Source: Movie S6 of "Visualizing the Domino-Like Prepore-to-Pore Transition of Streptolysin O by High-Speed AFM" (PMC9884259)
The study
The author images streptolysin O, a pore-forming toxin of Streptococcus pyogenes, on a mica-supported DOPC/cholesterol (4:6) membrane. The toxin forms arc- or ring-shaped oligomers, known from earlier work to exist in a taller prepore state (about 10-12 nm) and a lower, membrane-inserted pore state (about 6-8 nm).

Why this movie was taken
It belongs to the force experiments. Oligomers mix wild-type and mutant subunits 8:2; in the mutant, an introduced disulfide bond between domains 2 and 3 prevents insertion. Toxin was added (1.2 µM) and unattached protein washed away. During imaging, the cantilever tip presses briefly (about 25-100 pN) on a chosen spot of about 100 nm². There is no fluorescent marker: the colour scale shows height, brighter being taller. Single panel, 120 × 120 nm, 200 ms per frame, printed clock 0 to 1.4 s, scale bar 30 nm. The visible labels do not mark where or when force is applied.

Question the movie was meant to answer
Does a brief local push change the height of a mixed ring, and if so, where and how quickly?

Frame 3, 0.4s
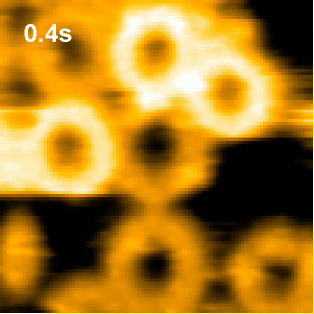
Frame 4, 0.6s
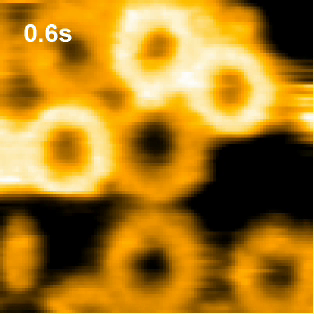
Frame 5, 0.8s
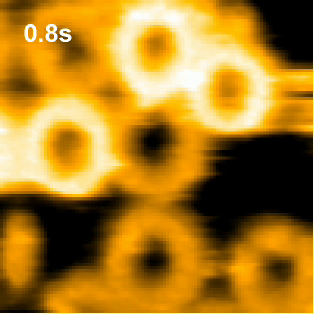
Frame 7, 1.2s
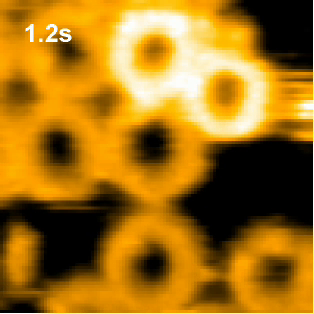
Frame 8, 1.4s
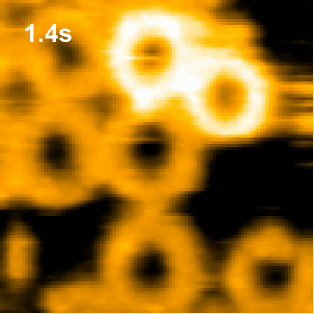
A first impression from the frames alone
An adjoining tall assembly lowers in the same interval as the pressed ring. Seen: this assembly is tall up to 0.8 s and at the height of the low rings at 1.2 and 1.4 s. The press mark described at 1.0 s lies on the opposite side of the isolated ring. Inference: collapse crossed a contact between oligomers, or the two are one fused or interlocked oligomer partly out of view. Another possibility is that the tip struck this assembly while moving to or from the push site. The background speaks only of change within a ring, so passage between oligomers would be a further level of cooperativity.

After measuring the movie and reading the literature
Pushed ring and its touching neighbour drop together
In one event, after an AFM tip briefly pressed one side of a tall toxin ring, both the ring and tall material joined to its far side were at the low, membrane-inserted height by the next readable image; whether these were one connected assembly or two touching ones cannot be told.

What cannot be settled comes first. The neighbour is cut off by the field edge and the push frame is saturated, so neither its identity nor the order of the fall can be tested. There is one event.

That event is real. Between 0.8 and 1.2 s the tall material at the left edge drops from the brightness of prepore rings to that of pore rings, as fully as the pressed ring: all measured pixels in both regions cross the midpoint, against 1% in the two unpressed tall rings. Low rings hold level and drift is about 1 nm, so contrast or movement cannot explain it. The push appears as a dark patch on the ring's lower-right rim, about 13 nm short of the neighbour (distance partly inferred).

The cause is open. Ring and neighbour meet with no dip in height, across a 20-22 nm waist that widens again at the field edge in 4 of 5 pre-push frames. That hints at a second ring or arc out of view (inference). It does not reveal whether protein runs through the waist. In Movie S7 the pressed ring and its partner share an equally seamless junction with a 16-24 nm waist, yet the partner stayed tall to the end of the movie. In Fig. S1 two touching tall rings inserted about 8 s apart, without a push. Co-drop is therefore 1 of 3 touching tall pairs. Contact is not sufficient; a seamless look does not predict joint insertion.

Direct tip action remains possible at about 20%. Methods place the force at a locus of about 8 x 8 pixels during imaging, so the tip did not travel separately to the site, and frame 6 shows no second dark patch. Its clipping would hide a milder disturbance. Chance insertion in the same 0.4 s is unlikely, about 2e-4 by an eye-read of Fig. 4.

The paper calls S6 an oligomer that transitions at once and describes spread along an oligomer. Its force figure has no neighbour count. Interlocked arcs and concerted insertion are known in related toxins. I found no report of a push lowering a joined neighbour, within a limited open-access search. I put one connected assembly at about 42%, spread between distinct oligomers at 27%, and commit to neither as shown. Scoring touching tall partners across the author's 223 force applications at 8:2 would decide how often this happens.

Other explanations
(1) Insertion crossed a contact between two distinct oligomers: about 27%. For: two-lobed outline, co-drop after a push on the far rim. Against: co-drop in 1 of 3 touching tall pairs counted (S6 yes; S7 no; Fig. S1a no). In S7 the partner read 692, 655, 652, 646, 647 from 1.4 to 2.2 s while the pressed ring's left rim fell 631, 421, 376; in Fig. S1c R and L inserted at about 4.2 and 12.6 s (Fig. S1 was not a push). (2) Tip force or disturbed feedback acted directly on the assembly: about 20%. For: push rows y 172-200 also cross its lower part; frame 6 is clipped and cannot show a mild force. Against: Methods add force during imaging at a locus of about 8 x 8 pixels, about 100 nm2, so there is no separate travel; no second dark patch; S7 dip confined to its locus. (3) Independent spontaneous insertion in the same 0.4 s: under 3%; eye-read from Fig. 4, prepore at 8:2 roughly 20% then 13%, about 5e-4 per s or 2e-4 per 0.4 s; single-event selection and local crowding could raise it. (4) Drift, contrast or display artefact: under 2%. The remaining few per cent is unassigned.

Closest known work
Nearest: PMC9884259 (source; opened): same transition, force and mixed rings; describes spread along one oligomer. Left as new: only that a tall neighbour joined to the pressed ring came down in the same 0.4 s, n=1, unexplained. PMC4714976 (passages opened): AFM compression lowers individual trapped PFO complete rings; pressed at the centre with near-equal force on subunits; no neighbour response in passages read. PMC4381977 (passages opened): suilysin wild-type and locked subunits insert by concerted change; stable interlocked arcs contacting another arc or ring; no joint drop of two contacted oligomers in passages read. PMC4841516 (passages opened): LLO HS-AFM, neighbouring arcs anneal and interlock, cooperative insertion within arcs; no push or co-drop in passages read. PMC4043118 (not opened; title and opening only): incomplete pneumolysin oligomers form pores.

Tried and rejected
Recovering topography from frame 6 to time the fall: failed, uniform apart from the patch and codec noise at the clock corner. Absence of a dip, or waist width, as proof of fusion: rejected, since S7's non-transmitting junction and the unpressed S6 pair look alike. Edge widening as proof of a second ring: weakened, absent in frame 1. Low-state extents by threshold: uninformative, rings merge with surroundings. S5 fixed boxes: unreliable for the moving ring, so only the images and the steady aggregate (424-444) were used. Separate tip travel to the push site: contradicted by Methods.

